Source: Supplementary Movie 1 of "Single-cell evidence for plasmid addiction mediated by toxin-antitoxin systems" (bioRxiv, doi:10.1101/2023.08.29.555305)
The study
The authors cut a mini-F plasmid inside living E. coli with the I-SceI endonuclease, made from a second plasmid when arabinose is given, and follow single cells to test what plasmid-borne toxin-antitoxin systems do.

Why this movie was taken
It appears to be the empty-vector control (label "EV": plasmid with an I-SceI site but no toxin-antitoxin system). The file has no caption; strain and conditions are taken from the matching figure. FN053 cells sit in a microfluidic chip perfused with MOPS medium containing 0.4% arabinose and chloramphenicol. Single panel, phase contrast with fluorescence overlaid. SopB-mNeongreen (green; yellowish over red) binds the plasmid centromere and forms foci marking the plasmid; HU-mCherry (red) marks the chromosome. The strain also carries sulA-bfp, a reporter of the SOS DNA-damage response; its colour in this overlay is not stated. One image every 15 min; printed clock (h:min:s) 00:00:00 to 16:00:00. Scale bar length not given.

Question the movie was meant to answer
What happens to the plasmid foci, and to cell growth and the reporters, when I-SceI is induced in cells carrying the empty plasmid?

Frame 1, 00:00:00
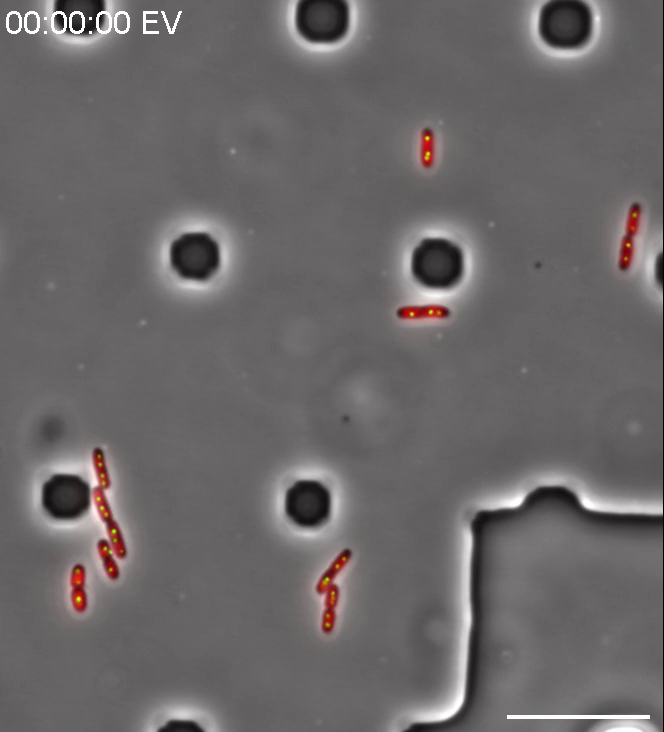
These E. coli cells each carry a few copies of mini-F, a plasmid too scarce to be inherited reliably by chance. Its Sop system handles inheritance: SopB loads onto the plasmid centromere, and in other work the SopA ATPase uses the nucleoid as a scaffold to space the copies apart, so that each daughter receives at least one. Arabinose drives production of I-SceI, which should cut mini-F at its single engineered type of site. Known fates of such a break are degradation from the ends by RecBCD, or repair from an intact sister copy; if every copy is cut, loss is likely. The exposed DNA could also trigger SOS, in which SulA blocks FtsZ and cells grow without dividing. Because this plasmid encodes no toxin-antitoxin system, the movie tests what cutting and loss do by themselves.

At the start, the plasmid is present and apparently well partitioned: essentially every cell shows about two to four SopB-mNeongreen foci spread along its length, over HU-mCherry-marked nucleoids. The dozen or so cells are short rods, several paired end to end or constricted, so division appears to be under way. None is filamentous, and no separate sulA-bfp signal is evident, giving no sign of strong SOS yet.

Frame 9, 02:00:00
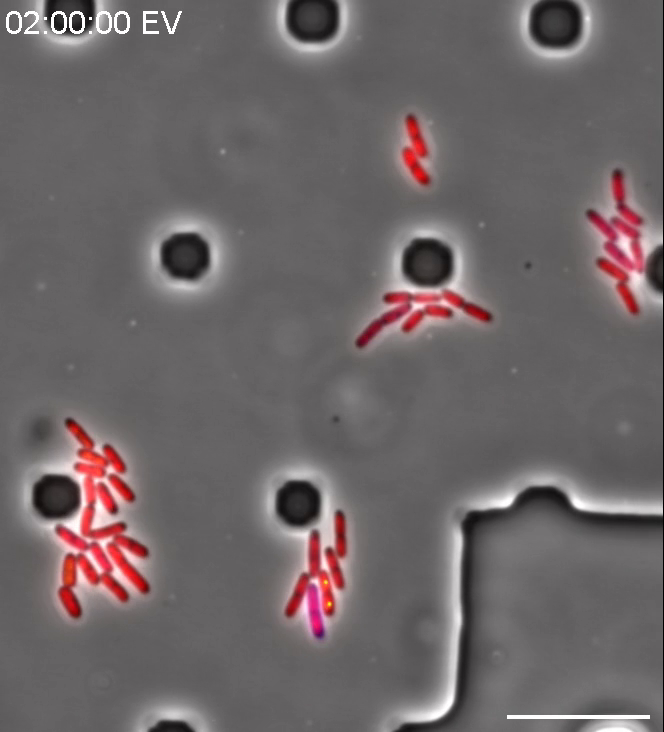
I-SceI is probably cutting every copy in most cells, and the plasmid is lost within about one generation. SopB-mNeongreen foci disappear cell by cell from 15 to 30 min onward: about two thirds are gone by 45 min, a few cells keep them past 75 min, and from 1 h 45 min to 2 h clear foci remain only in one cell of the lower central group. That asynchrony probably reflects uneven I-SceI accumulation, and the holdout may have too little enzyme or be repairing cuts from an intact copy. A cell that lost its foci after 75 min becomes diffusely brighter, as expected if SopB is released once its centromere DNA is degraded.

Losing the plasmid does not stop growth: cell numbers roughly triple, and most cells stay short and keep dividing. SOS is uneven. One cell beside the holdout, focus-free since about 45 min, gains a signal that is probably sulA-bfp at 1 h 30 min; by 1 h 45 min the signal is strong and the cell is longer than its neighbours, so division is probably delayed. Weaker signal appears in the right-hand group from about 1 h, and later in the central group. The damage signal follows focus loss in these cells but varies widely between them.

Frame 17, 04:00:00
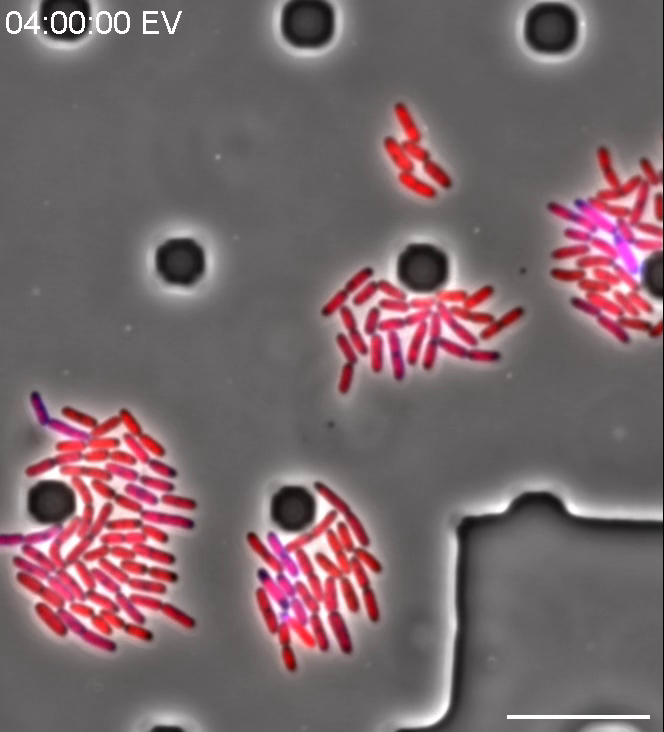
The cells are now essentially cured of mini-F and most grow well without it. The last holdout divides around 02:15: one daughter is focus-free by 02:30, and the other loses its SopB-mNeongreen foci by 02:45, then glows diffusely and passes the glow to its own daughters until it fades around 03:45. This supports SopB being released from a lost centromere and then diluted by growth. The late loss also suggests delayed cutting rather than lasting resistance.

The larger groups expand about three- to fourfold, one doubling every 60 to 75 min, and most cells stay short rods with HU-mCherry-marked nucleoids. The small upper group grows more slowly.

Probable sulA-bfp signal spreads partly by inheritance: the first strong cell divides by 02:30, so its division block was temporary, and the descendants of one daughter stay positive. Its other daughter fares worse. After about 03:00 it stops lengthening, and by 03:45 it has lost the reporter signal while HU-mCherry stays bright. A cell that does not grow cannot dilute BFP, so it is probably leaking cytoplasm and dying. In the left-hand group, cells focus-free for at least an hour also turn positive, two by 02:15 and another after 03:15. This weakens my earlier link to cutting; slow BFP maturation or sporadic chromosomal damage could contribute.

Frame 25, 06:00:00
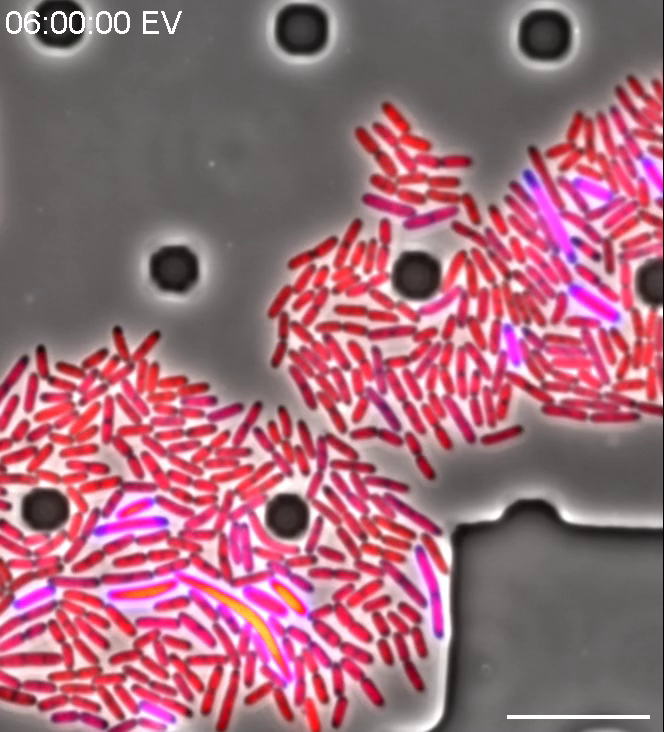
Without mini-F, most E. coli cells keep growing and dividing, while a small minority enters a deeper SOS response. The large groups together expand about threefold and merge, still mostly short HU-mCherry-marked rods; the slow upper group also roughly doubles.

The first long filament does not come from the sulA-bfp-positive family in the lower central group, but from a neighbouring lineage that lost its foci before 00:45 and showed no reporter signal until about 04:00. It lengthens from 04:15 and by 06:00 is about five normal lengths long without visible septa, as expected if SulA blocks FtsZ while mass keeps increasing: between 05:15 and 06:00 it lengthens by about half, the same pace as the population. Its positive neighbours stay shorter. The non-growing daughter of the first SOS cell is still a short rod of unchanged length, so SOS can end in division, filamentation or arrest.

Other cells in the left-hand and right-hand groups brighten hours after losing their foci, favouring sporadic chromosomal damage or imaging stress over continued plasmid cutting, though neither is shown. The filament and a few other SOS cells develop a differently displayed core from about 05:15. It arises only inside cells already strongly positive and forms no discrete foci, so it is probably very high reporter signal rather than returning plasmid.

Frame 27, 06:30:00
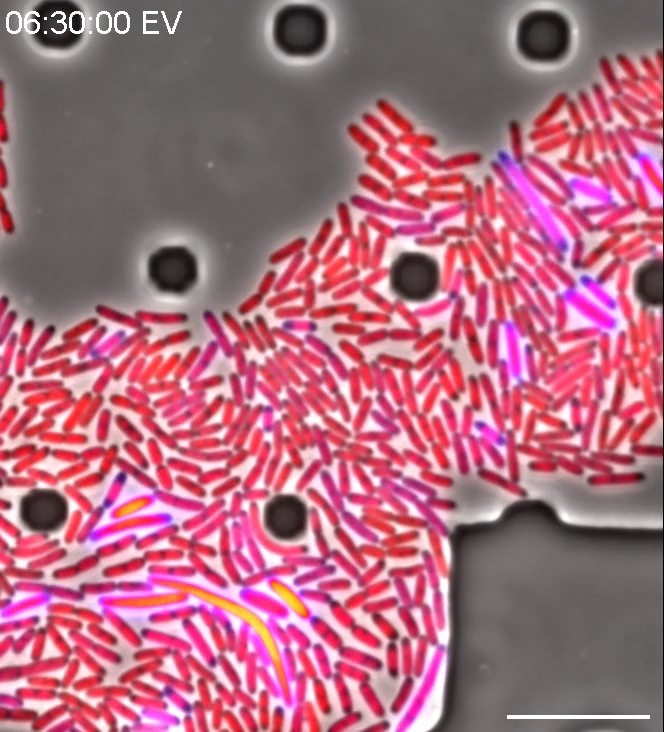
The cured E. coli population keeps growing without mini-F. Short, HU-mCherry-marked rods fill the gap between the lower and central groups, and the upper group is now joined to the continuous layer. No SopB-mNeongreen foci reappear.

The strongly SOS-positive cells do not all respond alike. The long filament lengthens by about a quarter in 30 min and still shows no visible septum, and another positive cell in the right-hand group clearly elongates. A short cell near the left pillar, and another beside the filament, brighten or stay very bright but lengthen by only about 15%, roughly half what the earlier population rate predicts. Some cells may therefore be slowing growth as well as division, perhaps because damage is severe, and slower dilution would let stable BFP accumulate.

The cell near the left pillar brightens stepwise, its positive neighbour starts to follow by 06:30, and the signal is graded from rim to core. This supports very high sulA-bfp signal as the source of the bright cores.

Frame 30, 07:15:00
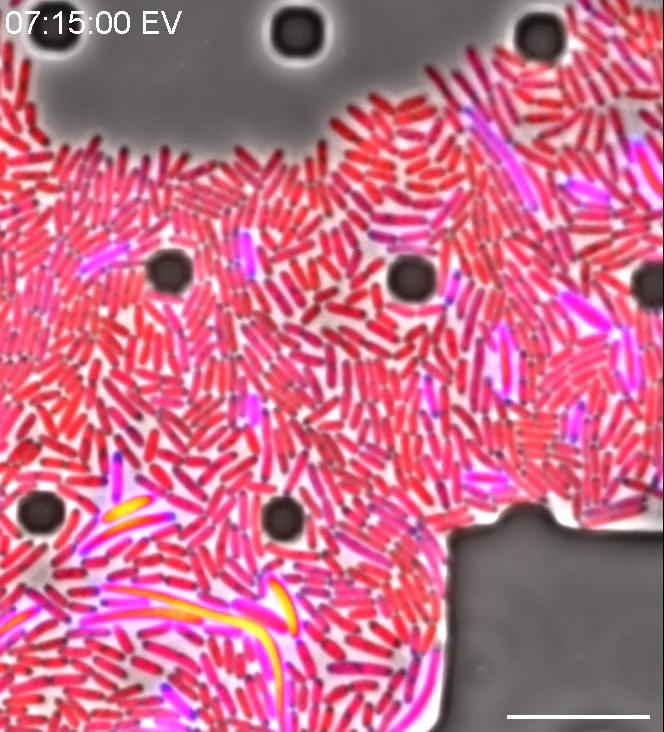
The plasmid-free E. coli layer keeps expanding, mostly by collective pushing. As cells throughout the layer elongate and divide, they displace those ahead, so the left-hand front advances several cell lengths in 45 min, closes around a pillar, and meets the cells along the far left edge. Many rods behind it lie side by side along the direction of travel. Most remain short, and no SopB-mNeongreen foci return.

New SOS episodes appear among these cured cells. Two faintly tinted cells near the engulfed pillar brighten by 06:45 and lengthen without visible division through 07:15, while their neighbours stay short. This fits fresh sulA-bfp induction with SulA-blocked septation, probably after sporadic damage, since both lack visible plasmid foci.

The long filament now lengthens clearly and still shows no septum, so its growth machinery works. The short, very bright cells beside it and by the lower left pillar gain little length, strengthening the case that some SOS cells also grow slowly. None visibly lyses.

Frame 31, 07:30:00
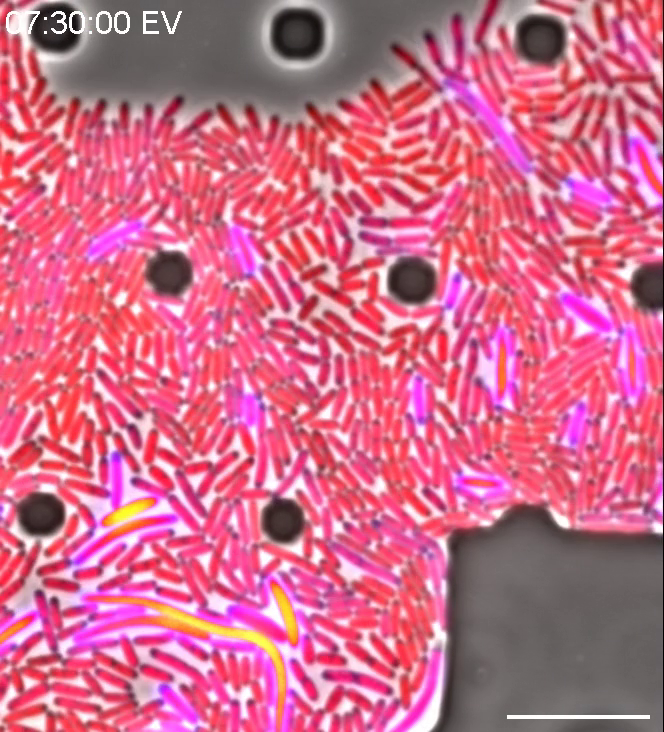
The plasmid-free population keeps converting growth into outward pushing, and displacement builds up along the layer. Cells level with the lower pillars hardly move, the sulA-bfp-positive pair beside the upper-left pillar shifts by about half a cell length, and the front advances more than one cell length in 15 min. At the earlier population rate, roughly one doubling every 70 min, a single rod would lengthen by only about a sixth, so front cells must be carried by the summed elongation of the rows behind. Many rods along the edge now point into the open space. This argues against a broad growth cost of losing mini-F.

SOS remains a minority state. Both cells near that pillar lengthen further without a visible septum, consistent with continued SulA inhibition of FtsZ. Two right-hand positive cells develop the bright core seen earlier in stronger responders, supporting the idea that it reflects rising reporter signal. The short, very bright cells still lengthen more slowly than the population did, and no SopB-mNeongreen foci return.

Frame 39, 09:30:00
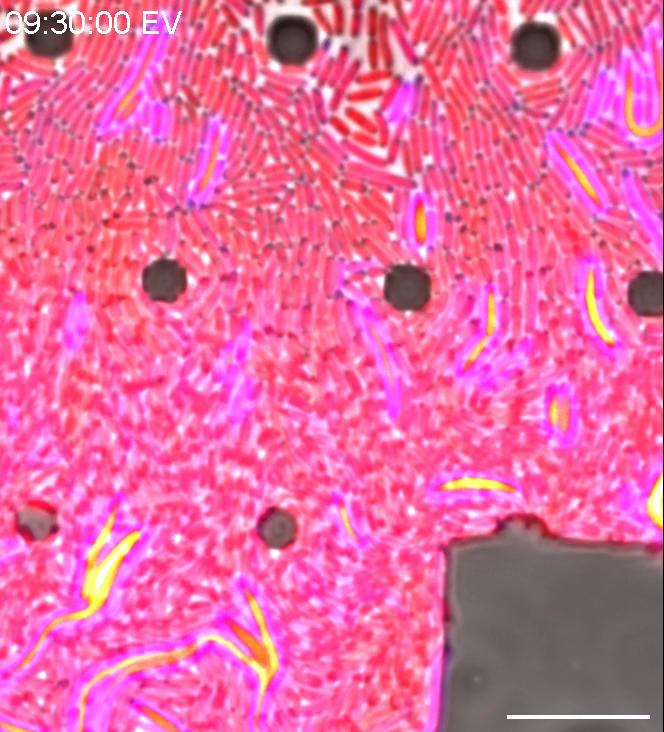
The plasmid-free population has outgrown its single layer. The front leaves the field by about 08:15 and most gaps close, so further growth builds pressure. Around 09:15, cells near the block and lower pillars lose their sharp outlines. By 09:30 this mottled zone reaches toward the middle pillars, and red signal appears over the lower-left pillar. Cells there are probably being squeezed into overlapping layers, perhaps lifting the chamber roof. The zone starts where cells were moving least, whereas those farther up are still carried outward in a sharp layer. This is further evidence that losing mini-F does not halt growth.

SOS remains a minority response but deepens. The positive cell right of the upper-left pillar lengthens less than twofold in two hours, without a visible septum, so it grows well below the earlier population rate. The long filament bends and kinks, as expected for a flexible cell under compression. No SopB-mNeongreen foci return where cells can still be resolved; overlap hides division and lysis elsewhere.

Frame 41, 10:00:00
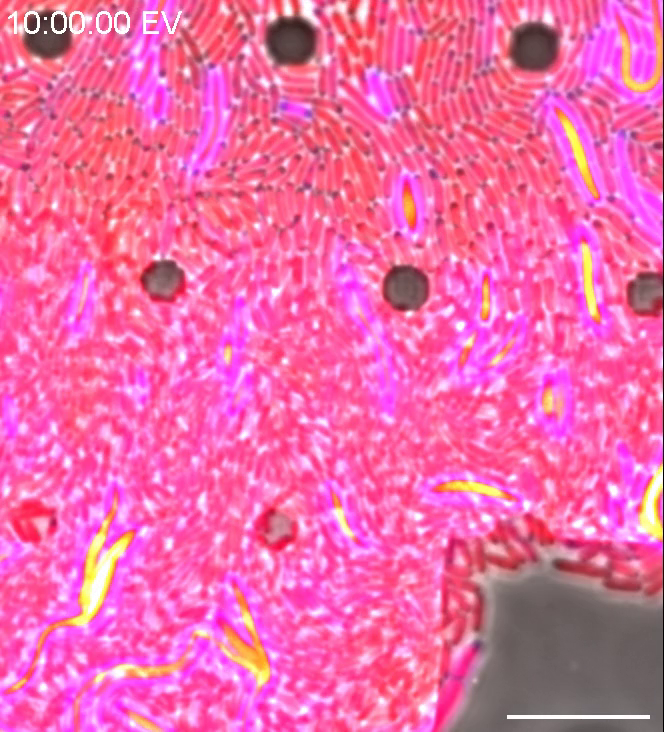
The plasmid-free population now generates enough pressure to force its way beneath the chamber structures. Along the block, a single row of cells appears inside the former edge by 09:45, thickening to about two or three rods deep by 10:00. These rods have sharp outlines, so the new space probably admits one layer. Cells also cover most of the lower-left pillar, rim the one beside it, and begin intruding at the middle pillars. This strengthens the idea that growth is lifting the roof. The mottled, probably multilayered zone spreads past the middle pillars, while the remaining gap near the top fills.

SOS cells keep diverging. The bright-cored cell to the upper right lengthens by roughly a fifth without a visible septum. A positive cell below the upper-left pillar loses its bright core, perhaps as the reporter dilutes. The bent bright cell beyond the central pillar now appears as separate segments, possibly a late division, though overlap leaves this uncertain. No SopB-mNeongreen foci are evident.

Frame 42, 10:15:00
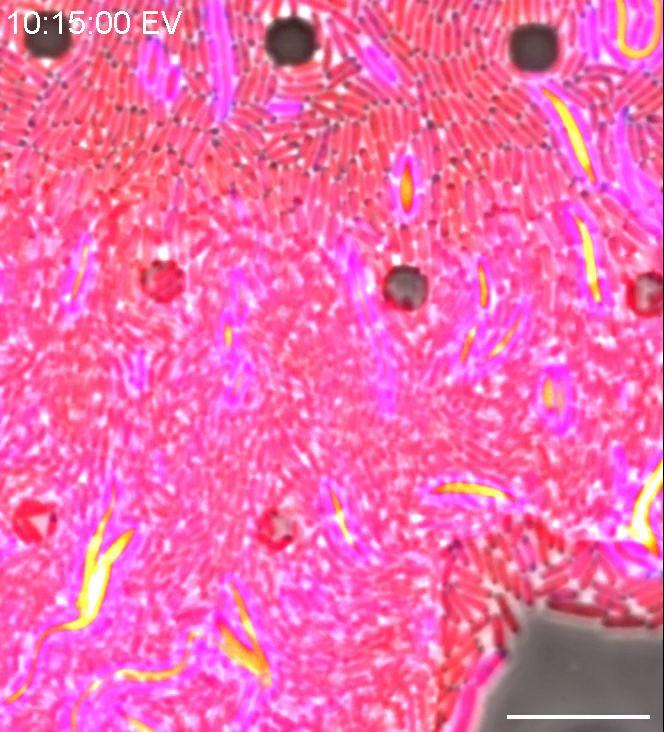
The plasmid-free population is pouring into the space beneath the block, giving growth a second outlet. The layer there thickens from about two or three rods to four or five in 15 min. Two rods at its leading edge are carried outward by almost a cell length while hardly lengthening themselves, so cells squeezed across the block's edge are probably driving the advance. Many rods behind them point outward, as expected when flow aligns them. Cells now cover the middle-left pillar and intrude at the middle-right one, while the upper pillars remain clear. This further supports roof lifting, with pressure probably greatest away from the open upper front.

SOS cells are carried passively too: a sulA-bfp-positive cell and one end of the bright curved filament cross the block's edge. The bright-cored upper-right cell lengthens only slightly, without a visible septum, so its slow growth continues. No SopB-mNeongreen foci appear in the newly resolved rods, consistent with stable plasmid loss.

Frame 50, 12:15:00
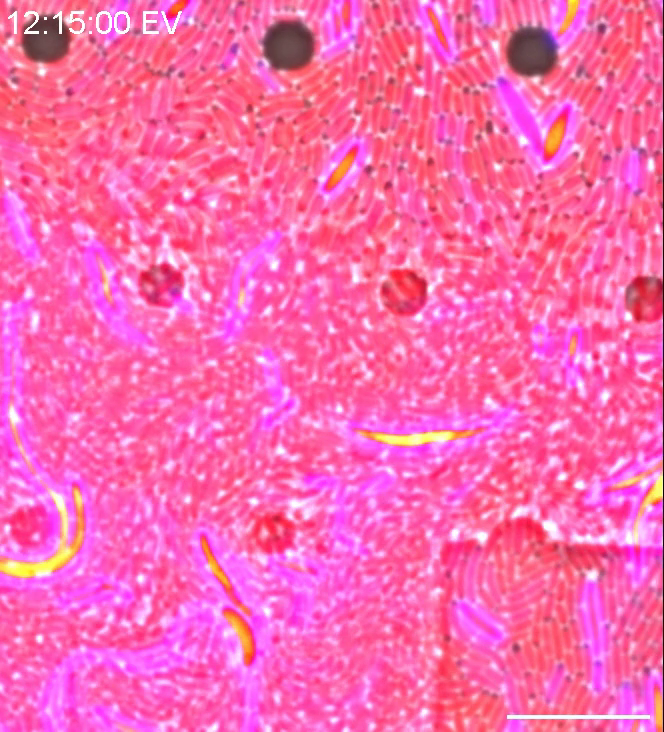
The plasmid-free population has nearly filled its available outlets, so continued growth now drives flow and rearrangement. Cells fill the visible space beneath the block by 11:00. They stay sharply outlined and pack into aligned domains, supporting a one-cell-deep gap there, and they also cover the middle-right pillar. Between 11:30 and 12:00 the right side reorganises quickly: a patch of the mottled zone resolves into separate rods around that pillar. Crowding is therefore locally reversible, probably because flow toward the open upper front relieves pressure.

Long SOS cells behave as flexible passengers. A bright filament stays draped beneath the upper-right pillar until 11:30, then slides round its side by 11:45, and by 12:00 only its trailing end is visible beyond the pillar. Meanwhile two shorter SOS cells come to rest in a V just below that pillar, and the lower-left filament bundle drapes around its own. The curved filament farther down loses its bright core, consistent with reporter dilution, though a shift out of focus could do the same. SOS remains a minority state, and no SopB-mNeongreen foci return in resolvable cells.

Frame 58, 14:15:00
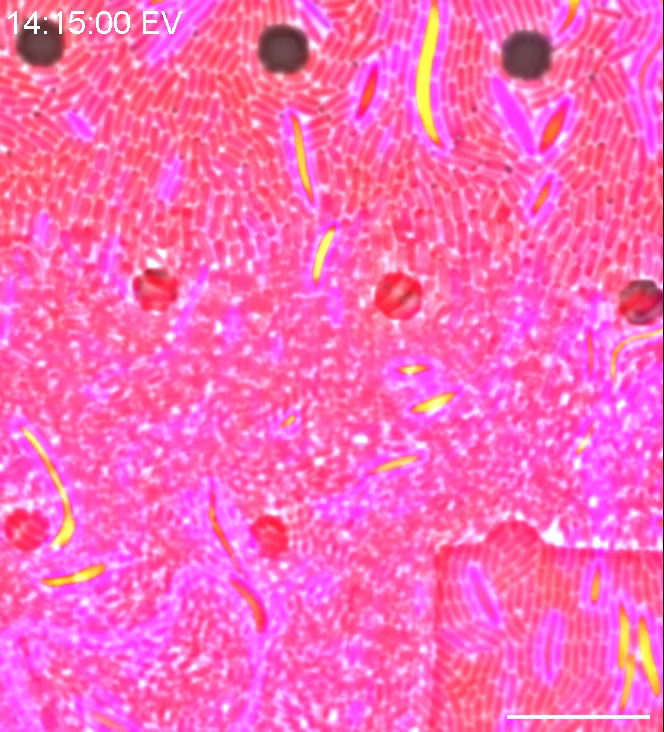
The plasmid-free layer flows toward the open upper front and then almost stalls. A curved SOS filament from the central crowded zone turns into line with this flow by 13:00. What is probably the same filament moves more than one filament length by 13:15, then lodges from 13:30, at first while smaller cells nearby keep advancing. From about 13:45 the slowdown is general: cells below the middle pillars shift by little more than a tenth of a cell length in 15 min. The continued flow seen earlier therefore no longer shows ongoing growth everywhere; jamming, or growth slowed by crowding and poorer nutrient supply, could explain the stall. Before it, the sharply outlined layer extends down to the middle pillars, strengthening the idea that outflow relieves crowding.

The two SOS cells below the upper-right pillar stay in the same V for two hours with almost no lengthening. The pillar probably shelters them from flow, and severe damage may be holding back their growth. The bright core of one dims meanwhile; without growth this cannot be dilution, so the reporter is probably bleaching or being lost.

Probable sulA-bfp signal now fills a broad patch on the right, so calling SOS a minority response no longer fits everywhere. Spread of an SOS lineage, new damage or stress in crowded cells could explain it, though overlapping layers exaggerate the signal. No SopB-mNeongreen foci return in resolvable cells.

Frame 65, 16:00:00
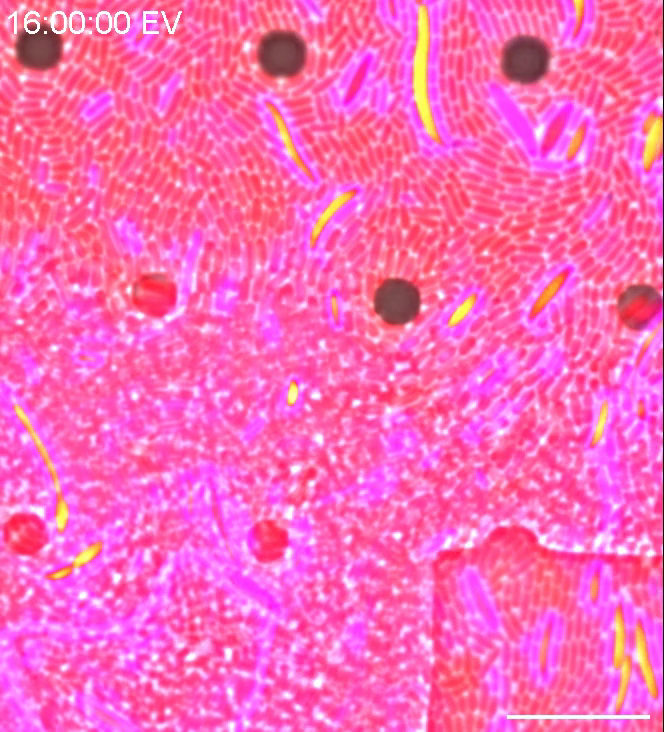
The plasmid-free population breaks its stall with a burst of movement, then almost stands still again. Between 14:30 and 15:15, cells on the right stream past the middle pillars and the mottled zone there resolves into separate rods. The middle-centre pillar is partly clear of cells by 15:00 and fully clear by 15:15, probably because falling pressure lets the roof settle. A stall followed by sudden release suggests that pressure had built up behind jammed cells. From 15:30 even bright SOS cells keep nearly the same positions, and over the last half hour cells shift by less than a tenth of a cell length per 15 min. Cells under the block barely shift throughout. Jamming, or growth slowed by crowding and poorer nutrient supply, now seems likely across the field.

The broad sulA-bfp patch on the right shrinks to scattered tinted cells as the layer thins, so overlap exaggerated it and SOS again looks like a minority state in resolvable cells. One positive cell is carried into the V below the upper-right pillar by 15:00 and lodges there.

No SopB-mNeongreen foci return in resolvable cells: mini-F is lost stably, and without a toxin-antitoxin system its loss did not prevent extensive growth.

